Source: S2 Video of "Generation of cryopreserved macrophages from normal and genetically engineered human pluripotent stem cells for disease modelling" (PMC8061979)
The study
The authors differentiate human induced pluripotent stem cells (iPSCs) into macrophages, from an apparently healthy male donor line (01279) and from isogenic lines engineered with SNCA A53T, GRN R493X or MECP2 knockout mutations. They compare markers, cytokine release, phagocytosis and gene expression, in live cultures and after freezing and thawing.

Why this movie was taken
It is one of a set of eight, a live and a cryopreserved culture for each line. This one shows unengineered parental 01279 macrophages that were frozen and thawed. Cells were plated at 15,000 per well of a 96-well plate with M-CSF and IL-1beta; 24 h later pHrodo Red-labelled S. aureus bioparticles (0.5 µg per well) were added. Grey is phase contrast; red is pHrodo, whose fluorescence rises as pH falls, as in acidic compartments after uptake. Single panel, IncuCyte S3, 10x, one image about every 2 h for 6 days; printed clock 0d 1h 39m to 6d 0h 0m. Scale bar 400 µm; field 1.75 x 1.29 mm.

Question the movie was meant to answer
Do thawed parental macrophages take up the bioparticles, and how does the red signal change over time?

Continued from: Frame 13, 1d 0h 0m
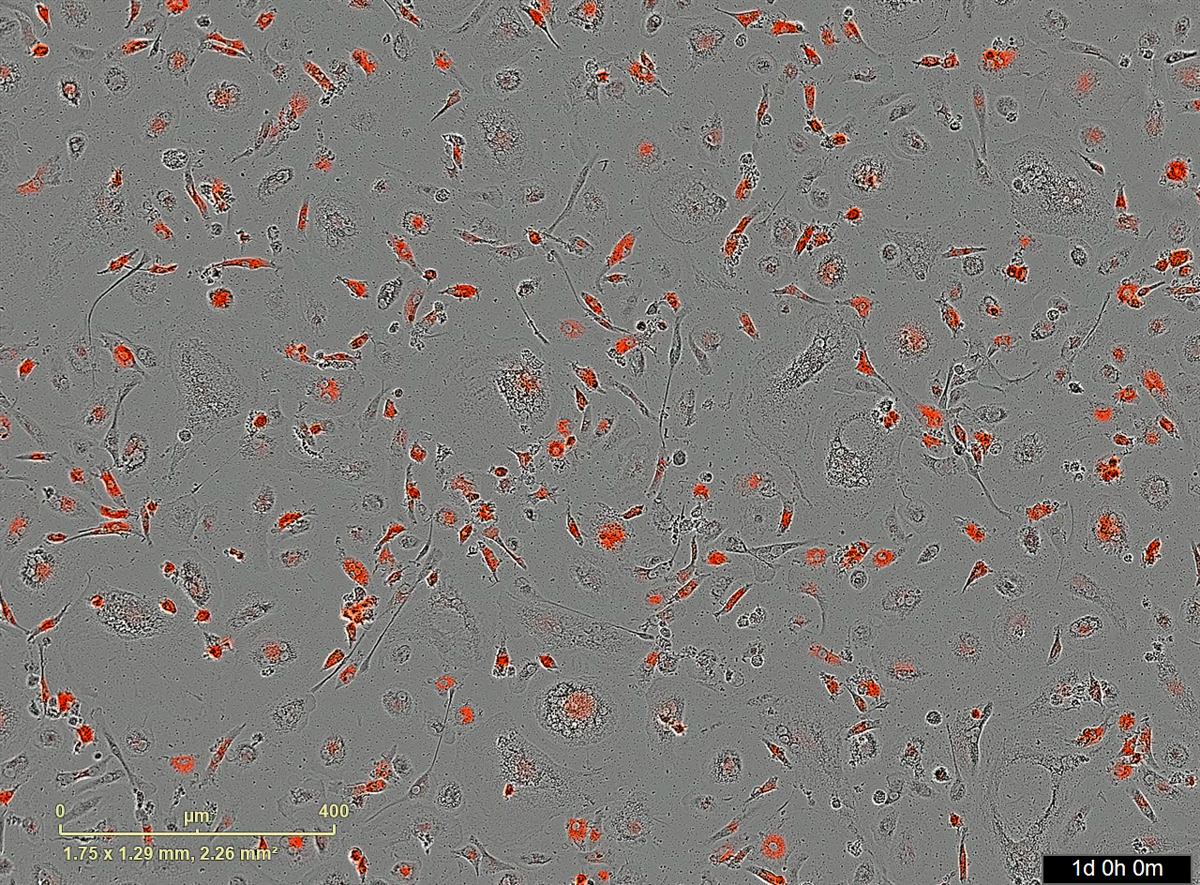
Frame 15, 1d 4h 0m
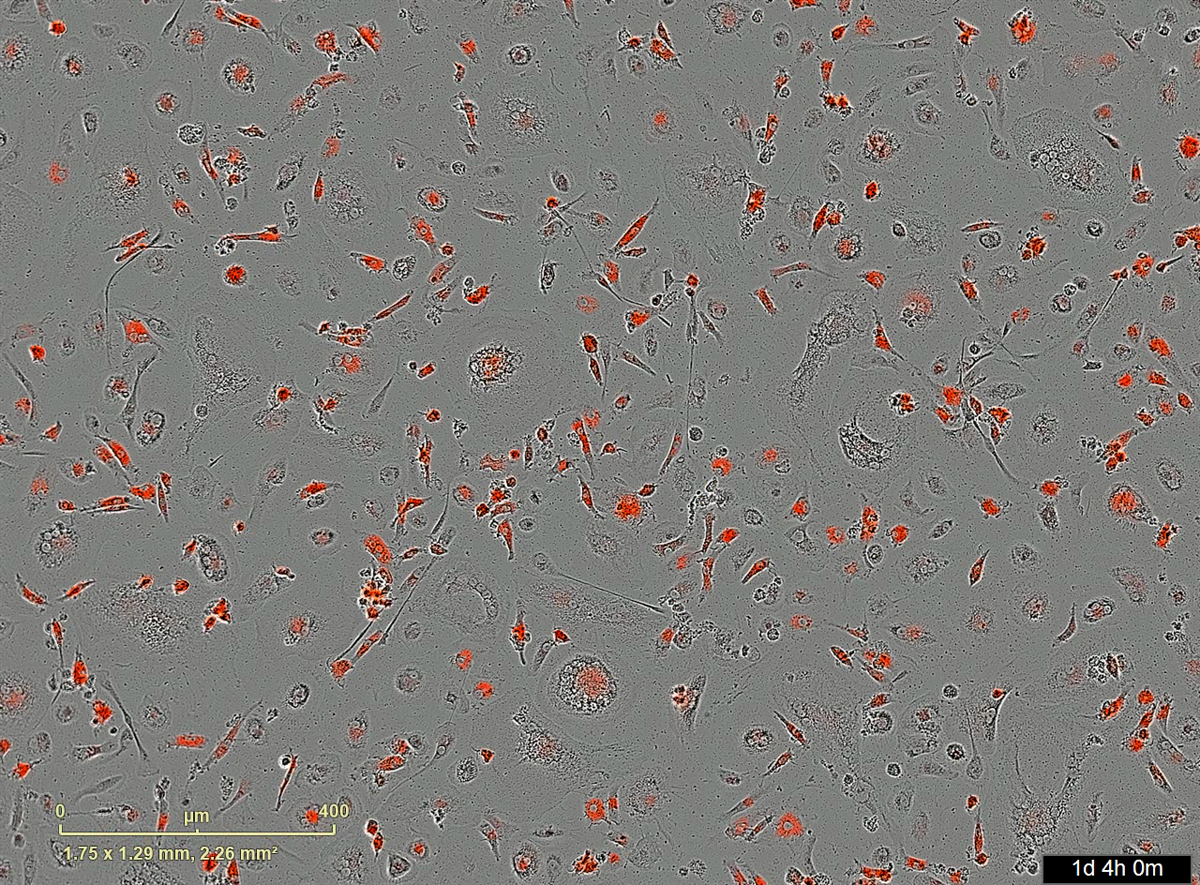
The macrophages keep their acidic cargo near the plateau, while neighbouring giant cells rearrange their organelles in opposite directions. At the lower left, the giant cell compacted earlier spreads again over four hours into two loose granular lobes, with faint, diffuse pHrodo mainly in one, so that compaction was temporary. The giant cell left of centre instead tightens its irregular vacuole mass into a rounder cluster and gathers patchy pHrodo into its middle. This probably reflects inward lysosome transport, so dilution may explain part of the weak signal here, though further acidification is possible. Opposite behaviour in one well argues for local cytoskeletal control rather than a culture-wide cue.

The two loaded small cells at the spreading giant's ends shift to its upper side, still bright and separate, further weakening engulfment or fusion as the explanation for contact. Below the persistent clump, loaded spindle cells remain lined up along long processes. Dark specks have thinned by about a third since 22 h without any matching rise in pHrodo. If they are bioparticles, uptake may continue while older cargo loses signal.

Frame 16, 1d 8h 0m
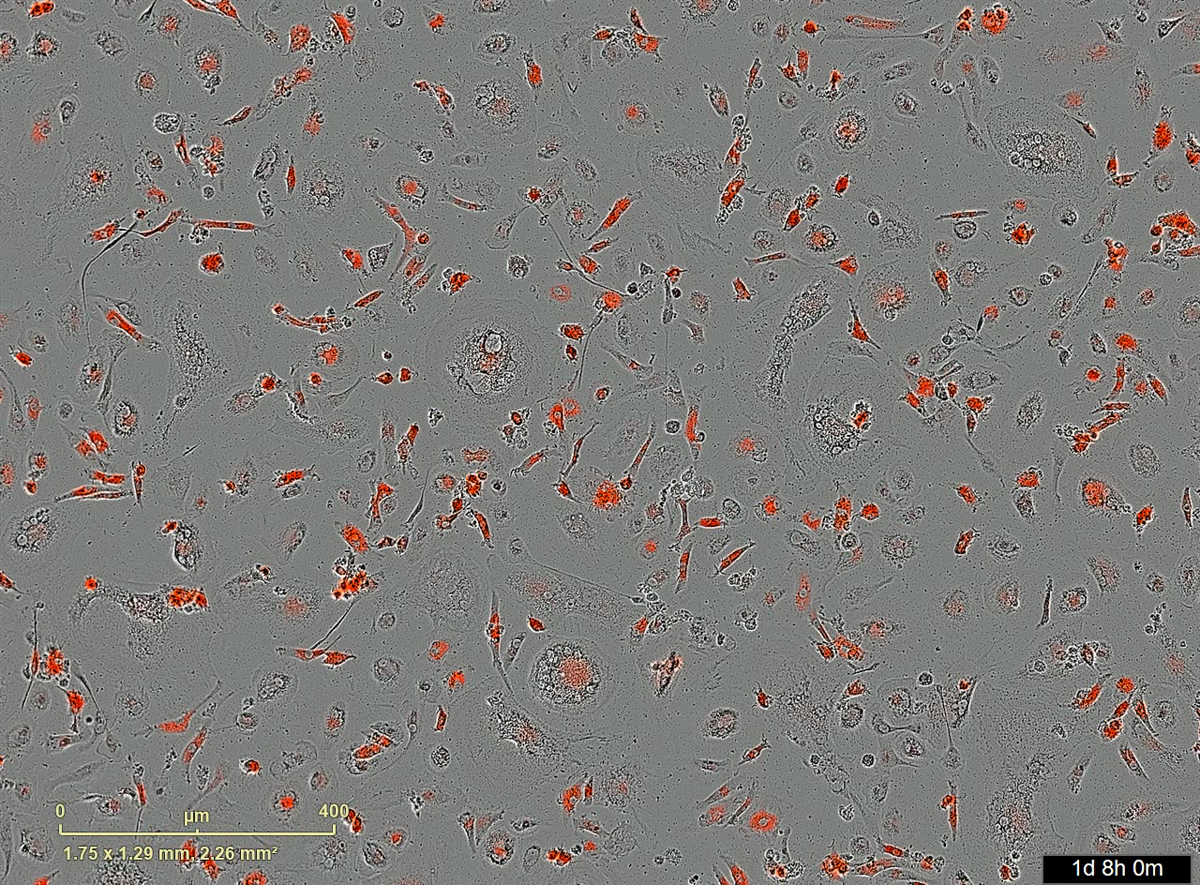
The macrophages keep their acidic cargo near the plateau, while the giant cells again reverse their organelle arrangements. Left of centre, the compact vacuole cluster opens over these four hours into a wider, irregular mass with one large clear vacuole, and patchy pHrodo remains just beneath it. Vacuole swelling or fusion probably pushes the cargo-bearing lysosomes aside, so the earlier gathering was temporary. Below the small-cell clump, another giant cell disperses its crescent of vacuoles into a fine granular zone with almost no pHrodo, whereas the vacuole-rich giant farther below keeps its labelled core.

Right of centre, a giant cell recentres its vacuoles, and a bright pHrodo focus now lies over their upper edge. This is probably the loaded small cell seen just above it earlier; overlap, engulfment or fusion cannot be separated here. Loaded cells also gather tightly at the lower-left giant's edge. Below the persistent clump, the paired long processes are reduced to one and the loaded cells at their far end turn sideways, consistent with retraction and new adhesion. Dark specks remain.

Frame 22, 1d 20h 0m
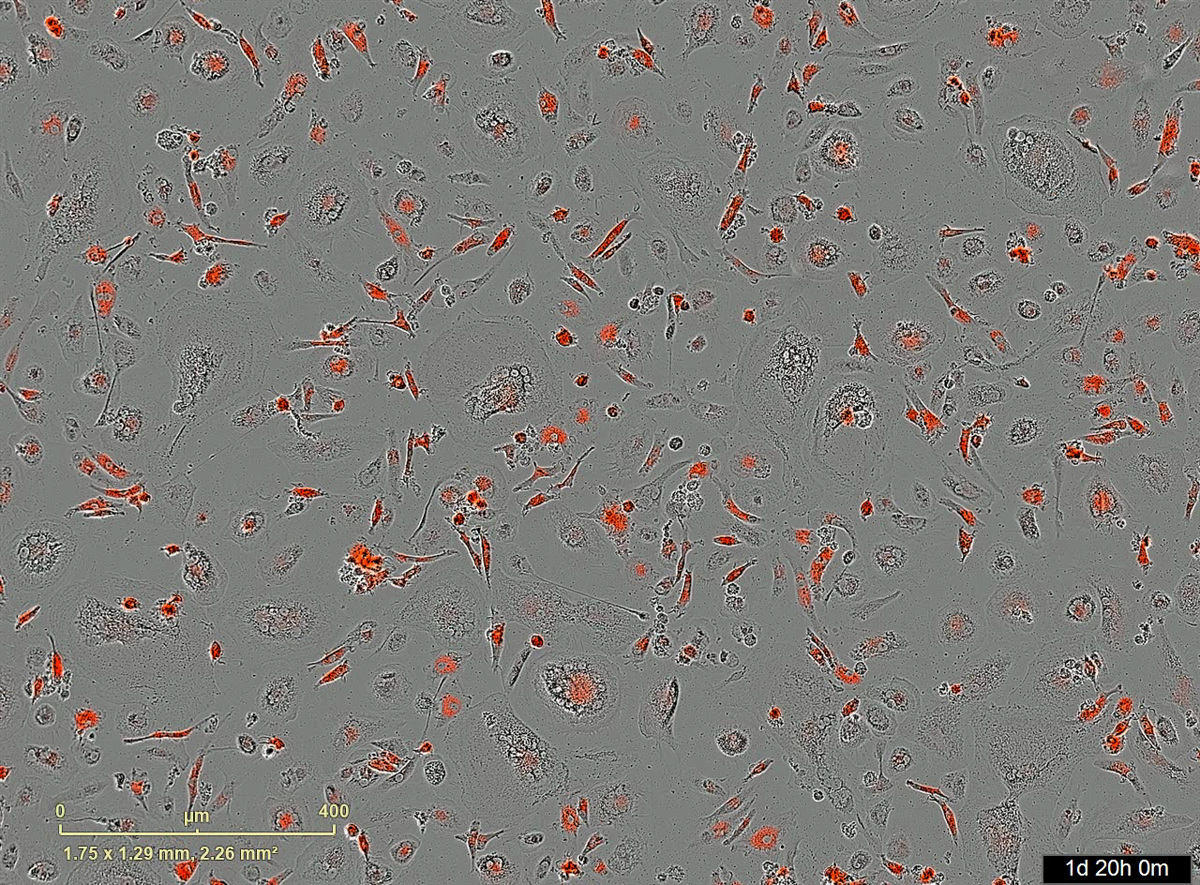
The macrophages lose only about 5% of their acidic signal over twelve more hours, while the dark specks between them fall by nearly half. If the specks are bioparticles, the cells are probably still clearing them, with loss from older cargo masking the new signal; detachment or debris clearance could also explain it.

Loaded small cells regroup by both joining and leaving their neighbours. Below the left-of-centre giant, a loaded cell joins the small clump, which rounds up into a dense, bright aggregate with spindle cells attached along one side. Stronger cell-cell adhesion with contraction probably drives this; crowding can explain the brightness without new uptake. At the lower-left giant, the loaded group loosens and one bright cell moves away, so at least that contact was neither engulfment nor fusion.

Several giants gather their organelles. The left-of-centre giant packs patchy pHrodo into a dense wedge, with its single large clear vacuole replaced by a few smaller smooth bodies at one end, and the upper-right giant compacts its zone around a faint labelled core, so weak signal can return there too. Right of centre, a pHrodo focus still lies among the vacuoles, making a passing overlap less likely, though engulfment remains unproven.

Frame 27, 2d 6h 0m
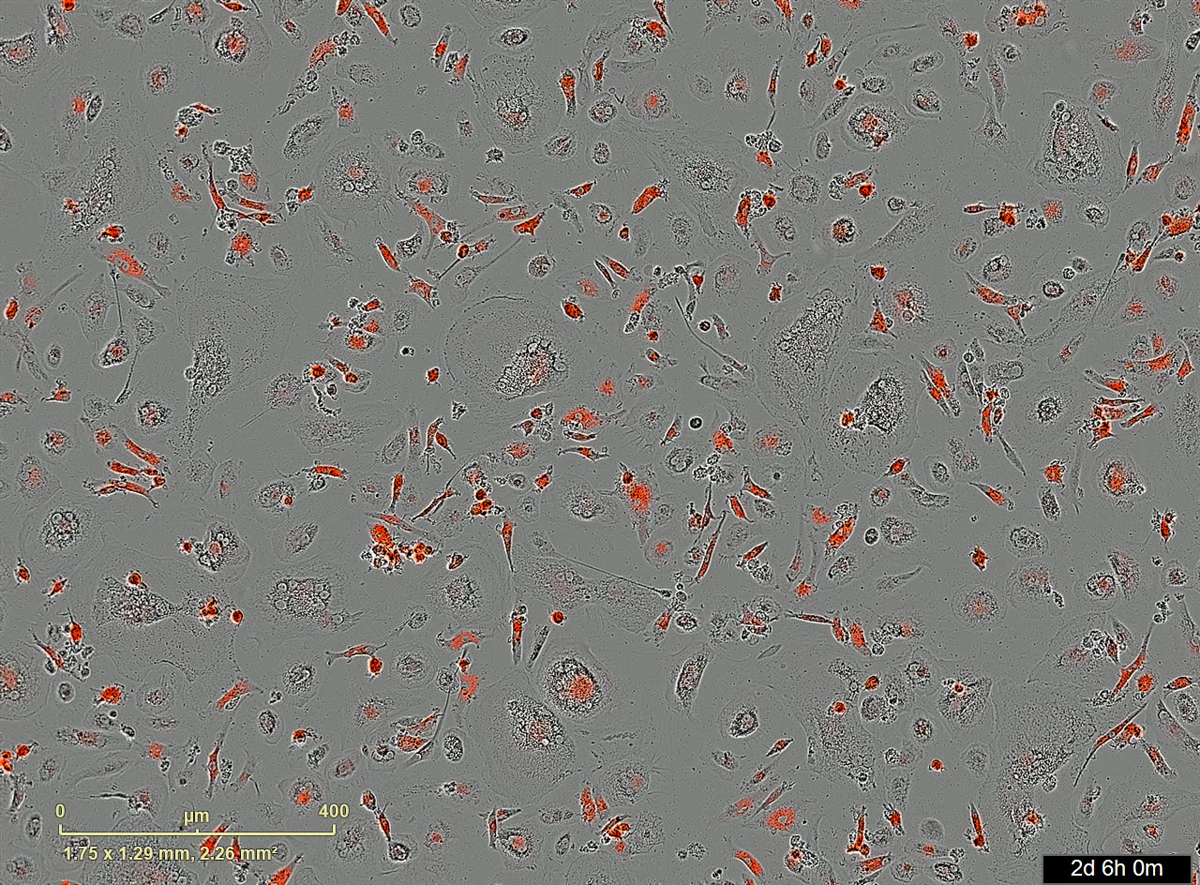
The macrophages begin a slow loss of acidic signal: total pHrodo drops by about 9% over these ten hours and is now about a quarter below its 18 h peak. Dark specks keep thinning, so any continuing uptake no longer keeps pace with cargo breakdown, weaker acidity, loss of loaded cells or bleaching.

The dense small-cell aggregate loosens. Within the first two hours it resolves into a broad, bright mass with rounded loaded cells strung along one side. These draw in and spread out again, ending as a looser row. This suggests reversible adhesion and contraction, so its earlier compact brightness was probably crowding. Whether the broad mass is one cell or several cannot be told here.

The left-of-centre giant keeps its pHrodo, increasingly on one side of its vacuole mass, probably because cytoskeletal transport sorts cargo-bearing lysosomes from weakly labelled vacuoles. The giant with the labelled core, below centre, holds its signal against the population's decline, whereas the upper-right giant stays only faintly labelled.

Right of centre, the bright focus now sits at the edge of the giant's vacuoles. This resembles a separate cell lying against or over it, so its persistence at 1d 20h was weaker evidence against passing overlap than I suggested.

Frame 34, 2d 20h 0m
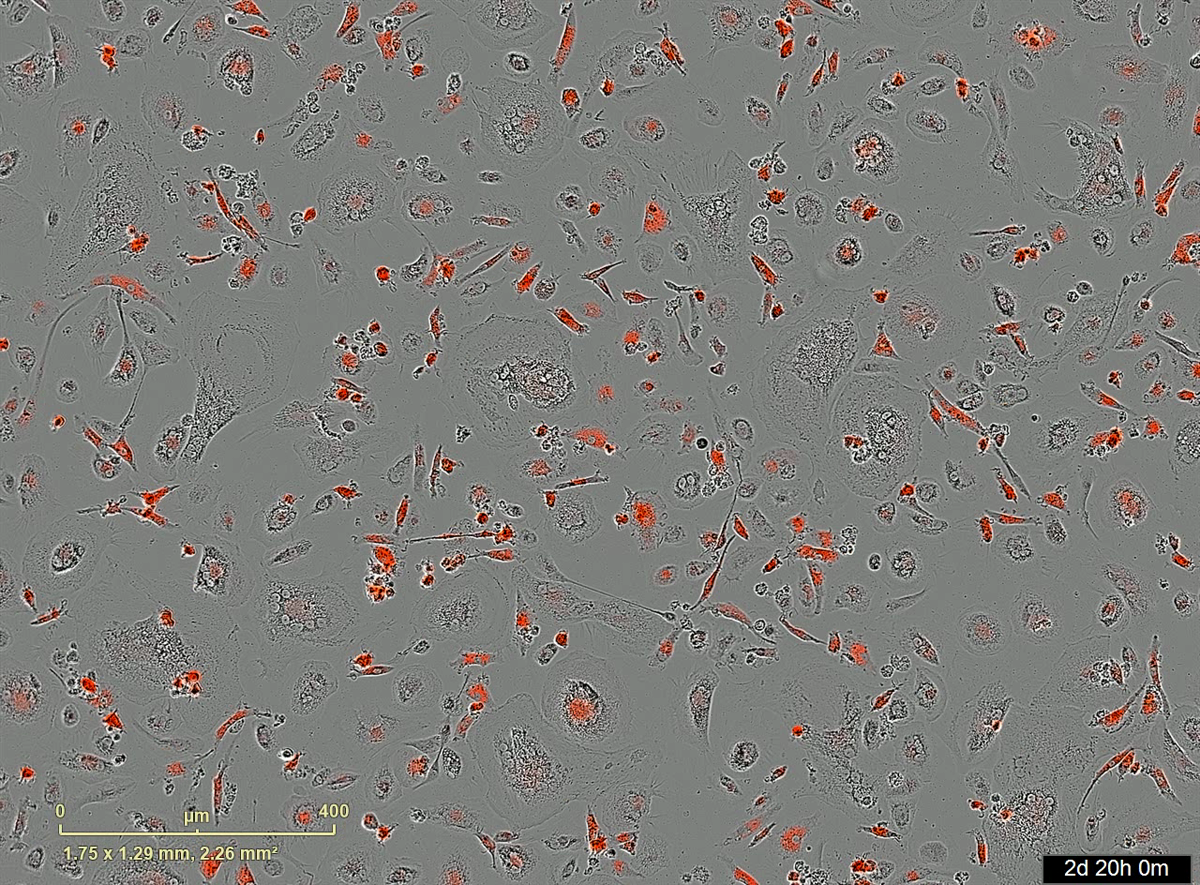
The macrophages continue to lose acidic signal slowly, to nearly 30% below the 18 h peak, but loaded cells can still spread and build long processes nearly three days in. At the left, a pHrodo-positive cell flattens into an elongated arc around two smooth, round, unlabelled bodies that persist from frame to frame, so it is probably binucleate. A second loaded cell near the field's edge sends a long, curved process toward it, close to contact by about 2d 14h, and keeps it, so stable adhesion and cytoskeletal support probably follow extension. The loosened small-cell aggregate contracts gradually into a narrow column, while a straight process links its upper end to loaded neighbours. This supports reversible adhesion; the cells do not visibly fuse.

The giants again differ. Left of centre, the vacuole mass broadens and pHrodo spreads among its vacuoles, so the earlier one-sided sorting was temporary. Farther left, another giant's nearly unlabelled granules draw into a dense wedge, clearing much of its thin sheet. The upper-right giant develops concave edges, suggesting partial retraction. The labelled core below centre is now about as bright as it has been, about twice its 4 h level.

Right of centre, the bright focus lies among the vacuoles again, so neither overlap nor engulfment can be settled.

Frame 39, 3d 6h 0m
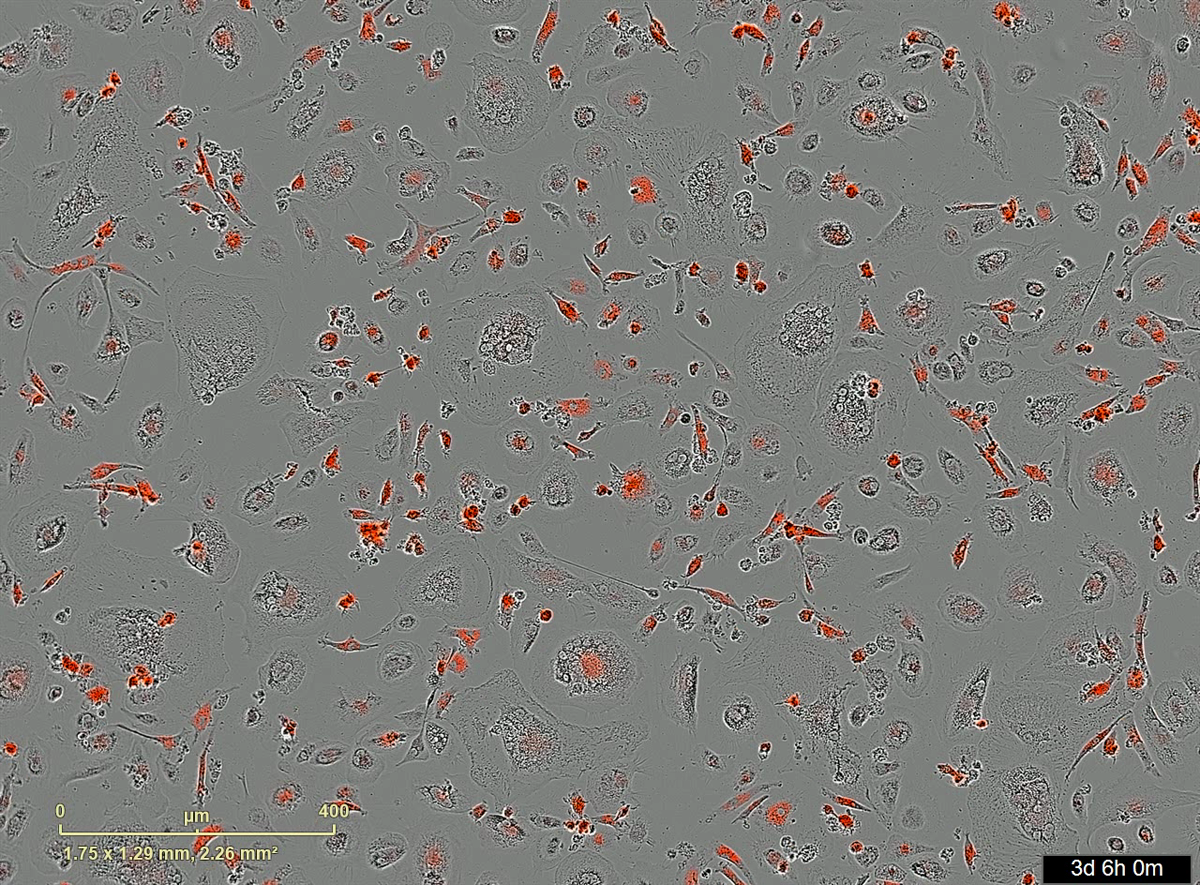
The macrophages lose a little more acidic signal over these ten hours, reaching about a third below the 18 h peak, while the left-of-centre giant loses most of its own as its organelles gather. Its broad vacuole mass rounds into a dense cluster of smooth bodies, and its patchy pHrodo fades over several frames to a trace. Dilution should lessen with compaction, so weaker acidity or breakdown of labelled cargo is now more likely here, although overlying vacuoles could hide some signal. By contrast, the giant below centre keeps its labelled core, though slightly dimmer, within a ring of smooth bodies that could be vacuoles or nuclei, and the upper-right giant, narrowing further as if retracting, regains faint pHrodo.

Farther left, the dense granular wedge fans out again, so that gathering was temporary. The small-cell column draws into a compact, angular clump and its straight process to neighbours is lost, whereas the curved process at the left persists, suggesting that adhesion differs locally. Right of centre, the bright focus returns to the vacuoles' edge, still unresolved.

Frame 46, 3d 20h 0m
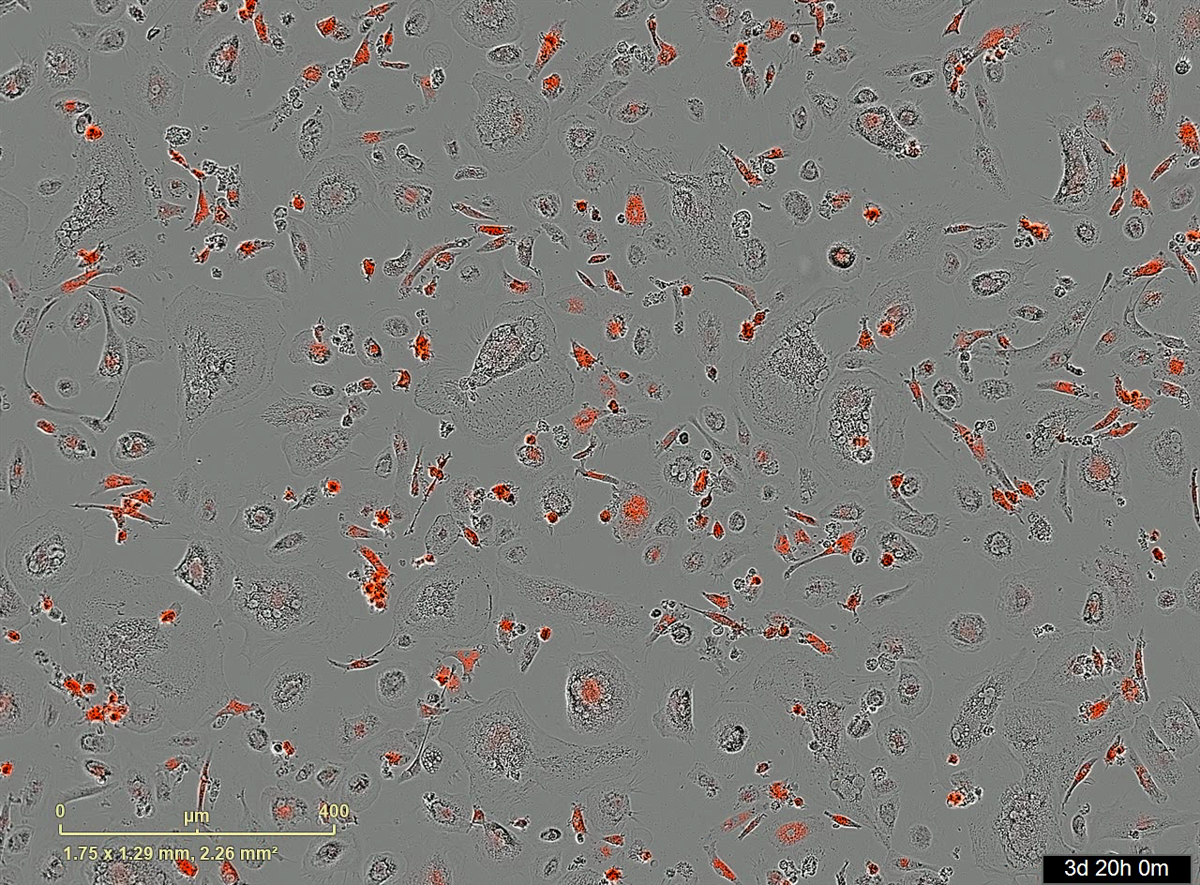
The macrophages lose about a tenth of their acidic signal over these fourteen hours, leaving it nearly 40% below the 18 h peak, while the left-of-centre giant polarises and regains faint pHrodo. Fewer cells are now labelled, and those that remain bright have dimmed only slightly, so the decline comes mainly from cells dropping below detection or leaving. In the giant, patchy signal returns among its vacuoles by about 3d 14h. The rounded cluster then draws into a teardrop and a long diagonal wedge, beside a broad, thin sheet with a sharp edge. Actin-driven spreading with cytoskeletal transport of organelles probably explains this shape. The signal's return weakens my earlier preference for cargo breakdown: masking by vacuoles or a reversible fall in acidity now fits better, though new uptake is possible.

Nearby, loaded small cells form an upright chain that breaks into separate groups by about 3d 18h, and a branched loaded cell stretches into a spindle. The small-cell clump lengthens, rounds up and lengthens again, further evidence of reversible adhesion and contraction.

The giant below centre keeps its labelled core, somewhat dimmer. Right of centre, the bright focus now lies deeper among elongated vacuoles, with engulfment still unproven.

